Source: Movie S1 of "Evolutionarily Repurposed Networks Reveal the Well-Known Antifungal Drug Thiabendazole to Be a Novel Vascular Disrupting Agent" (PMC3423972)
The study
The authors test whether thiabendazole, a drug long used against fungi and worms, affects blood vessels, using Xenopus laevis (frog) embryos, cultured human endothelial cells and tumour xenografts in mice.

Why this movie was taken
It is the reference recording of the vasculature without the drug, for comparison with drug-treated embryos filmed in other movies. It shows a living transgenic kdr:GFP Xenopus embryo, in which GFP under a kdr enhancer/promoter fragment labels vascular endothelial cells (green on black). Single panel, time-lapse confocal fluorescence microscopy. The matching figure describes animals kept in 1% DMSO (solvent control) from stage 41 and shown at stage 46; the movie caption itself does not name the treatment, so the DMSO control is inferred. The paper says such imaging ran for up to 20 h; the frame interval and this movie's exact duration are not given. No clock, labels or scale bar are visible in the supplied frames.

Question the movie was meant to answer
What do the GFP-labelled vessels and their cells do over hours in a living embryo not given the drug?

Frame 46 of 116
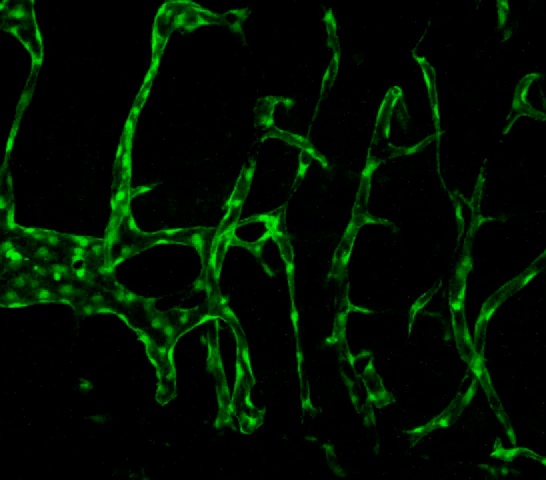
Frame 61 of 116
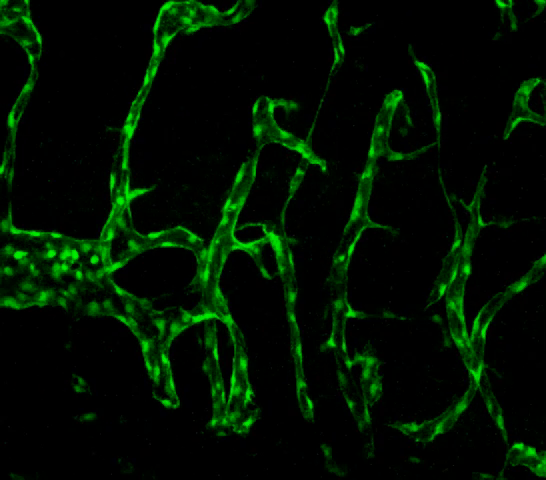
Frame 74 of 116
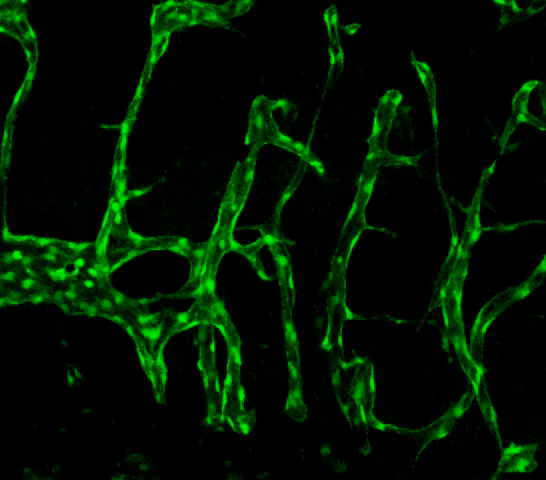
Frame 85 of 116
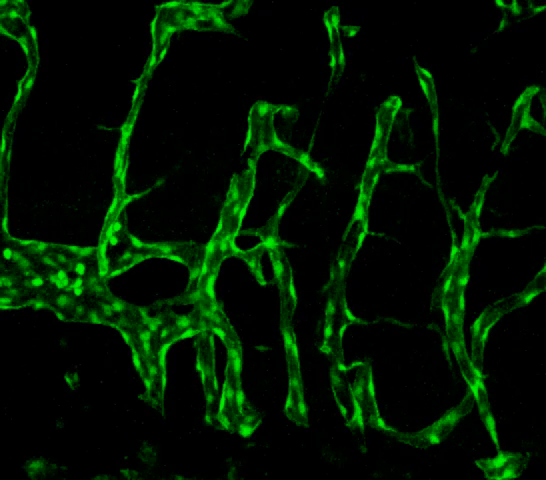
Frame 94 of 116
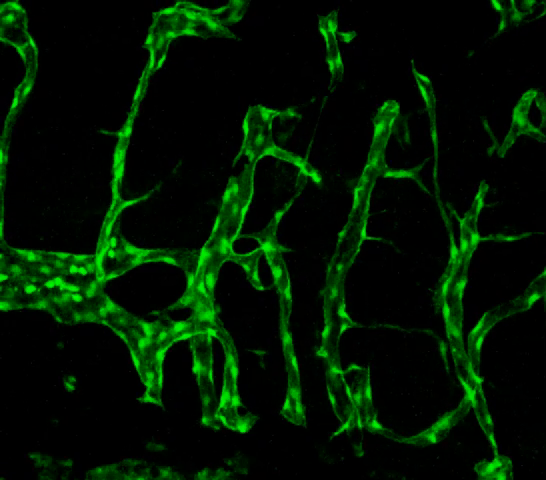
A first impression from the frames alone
Upright vessels seem to carve private channels out of the shared trunk plexus. Seen: from about frames 37-47 the second upright vessel no longer opens through one broad base. A narrow bright-walled limb runs over the trunk edge to the near corner of the large loop, separated from the bridge by a triangular pocket. From about frames 40-47 the third upright vessel also gains long continuous walls past the bridge junction toward the vessels below the loop. Both layouts last to the end, and the bridge between them later fails. The notes do not describe this. Inference: endothelial cells may be partitioning a shared plexus into separate through-tubes, perhaps by wall folding or artery-vein sorting, so the later loss of the bridge may be the last step of separation rather than random breakage. Overlapping vessels in a projection could mimic it.

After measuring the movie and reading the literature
One vessel mouth divides; another only crosses
In one untreated tadpole, the wide mouth joining one upright vessel to a shared plexus becomes crossed by a narrow double-walled limb, and hours later the upright narrows and the link beside it breaks, while the second reported "channel" is most likely just another vessel crossing at a different depth.

The claim cannot be settled from this movie: showing separate channels needs depth slices or a dye fill, and only one projection of one untreated animal exists. What survives is narrower. One of the two reported sites gains a new limb; the other is most likely a crossing.

At the second upright vessel, one broad mouth opens into the plexus for about the first 28 frames: an edge test positive in 60 of 60 frames on plain edge is positive in 1 of 28 there. By eye a narrow limb crosses the mouth from frames 34-37, about 6 h in by the clock in Figure S7. Measured, paired walls occupy 0-8% of sampled rows before frame 36 and 32-50% in frames 41-60, with 0-3% in a control patch over frames 36-60. They become less clear later (5-28% in 61-100), so "both layouts last to the end" is only partly right. Two round cells move into the pocket beside the limb from frame 74; none of four cells followed near the limb crossed it. The upright then narrows from about 22 to 12 px and the bridge breaks after frame 100.

Several results weaken the partition reading. The upright already has a doubled wall before the limb, so a second tube may simply have grown past the plexus. The pocket is darker than the plexus lumen in 10 of 10 sampled frames and near background in two, so a gap is possible. More round bodies of unknown origin reach the pocket late. I give partition about 45%, a passing tube or sprout about 40%. That the limb causes the bridge to fail is untested; it is only an order of events.

At the third upright, the plexus border runs across the aligned lower vessel in 112 of 116 frames, from the start, as expected of overlapping tubes. Movie S2 shows uprights passing the plexus likewise, one keeping straight walls as the neighbouring plexus rounds up. I put crossing at about 85%.

The paper uses the movie for growth and sprouting, and its Figure S7 arrowheads mark other sprouts. Division of a venous plexus is known in zebrafish, with an alternative account based on sprouts and folds, and pruning by cell rearrangement is well described. What may be new is a single frog example with the order limb first, bridge loss later. Z-slices at the second base over frames 28-45 would decide.

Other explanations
1. V2 limb is a sprout or second vessel passing the trunk at another depth (about 40%). For: doubled V2 wall before frame 30; limb walls continue from it; rounded lower tip in frames 66-94; crossings occur in this region. Against: V2 later narrows onto the limb instead of leaving a second vessel, and the trunk edge is not seen in the pocket (3/34); a crossing tube would leave the old mouth open, however, so this second point is weak.
2. Roll or drift brings old overlapping vessels into view (about 10%). For: about 3 px vertical drift over frames 33-41, neck shift of about 10 px. Against: no paired walls above 8% of rows before frame 36.
3. Intussusceptive pillar or mesh, i.e. a gap opening through the vessel (about 5%). For: pocket near outside background at frames 62-66. Against: round bodies later lie in it in projection.
4. Bridge loss is ordinary pruning unrelated to the limb (about 50%; compatible with any of these). For: it follows by about 10 h. Against: only the order of events and the narrowing of V2.
5. Splice or display artefact (under 3%).

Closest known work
Nearest: PMC6026200 (passages opened), zebrafish caudal vein plexus: pillars elongate and fuse, segregating dorsal from ventral vein. Same: a shared venous bed is divided within hours. Differs: rows of small pillars in well-perfused vessels, z-resolved.
PMC10706262 (passages opened): pillars arise by sprouting, lumen expansion and folds; expected splitting by serried pillars was not seen; connecting branches close and retract. Same: sprout- or fold-derived partitions and loss of redundant branches.
PMC4401649 (passages opened): pruning by cell rearrangement and lumen collapse. Same: thinning and detachment. Differs: no prior partition of a mouth.
PMC8318303 (passages opened): pruning of large caudal-vein loops by cell migration and stenosis.
PMC3795766, PMC4401640 and PMC3773334: abstracts only.
Left as new, if real: a frog trunk example, and the order limb first, bridge loss later, n = 1. Searches found no Xenopus report, but were limited to open titles and abstracts.

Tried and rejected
Splice or repeated frames. V3 as a new channel (112/116 border test). An earlier limb at V2: single peaks near x=120 in frames 1-21 raised this; images and the pair test (0-8% of rows) do not support it. Ridge strength as proof: dropped, because control overlaps at onset and late. Pocket brightness as proof of lumen: dropped, because it is darker than trunk lumen in 10/10 frames and near background in two. Drug movies as replicates: unsuitable. The blob detector lost the pocket cells at frames 104-108; presence there was judged by eye.

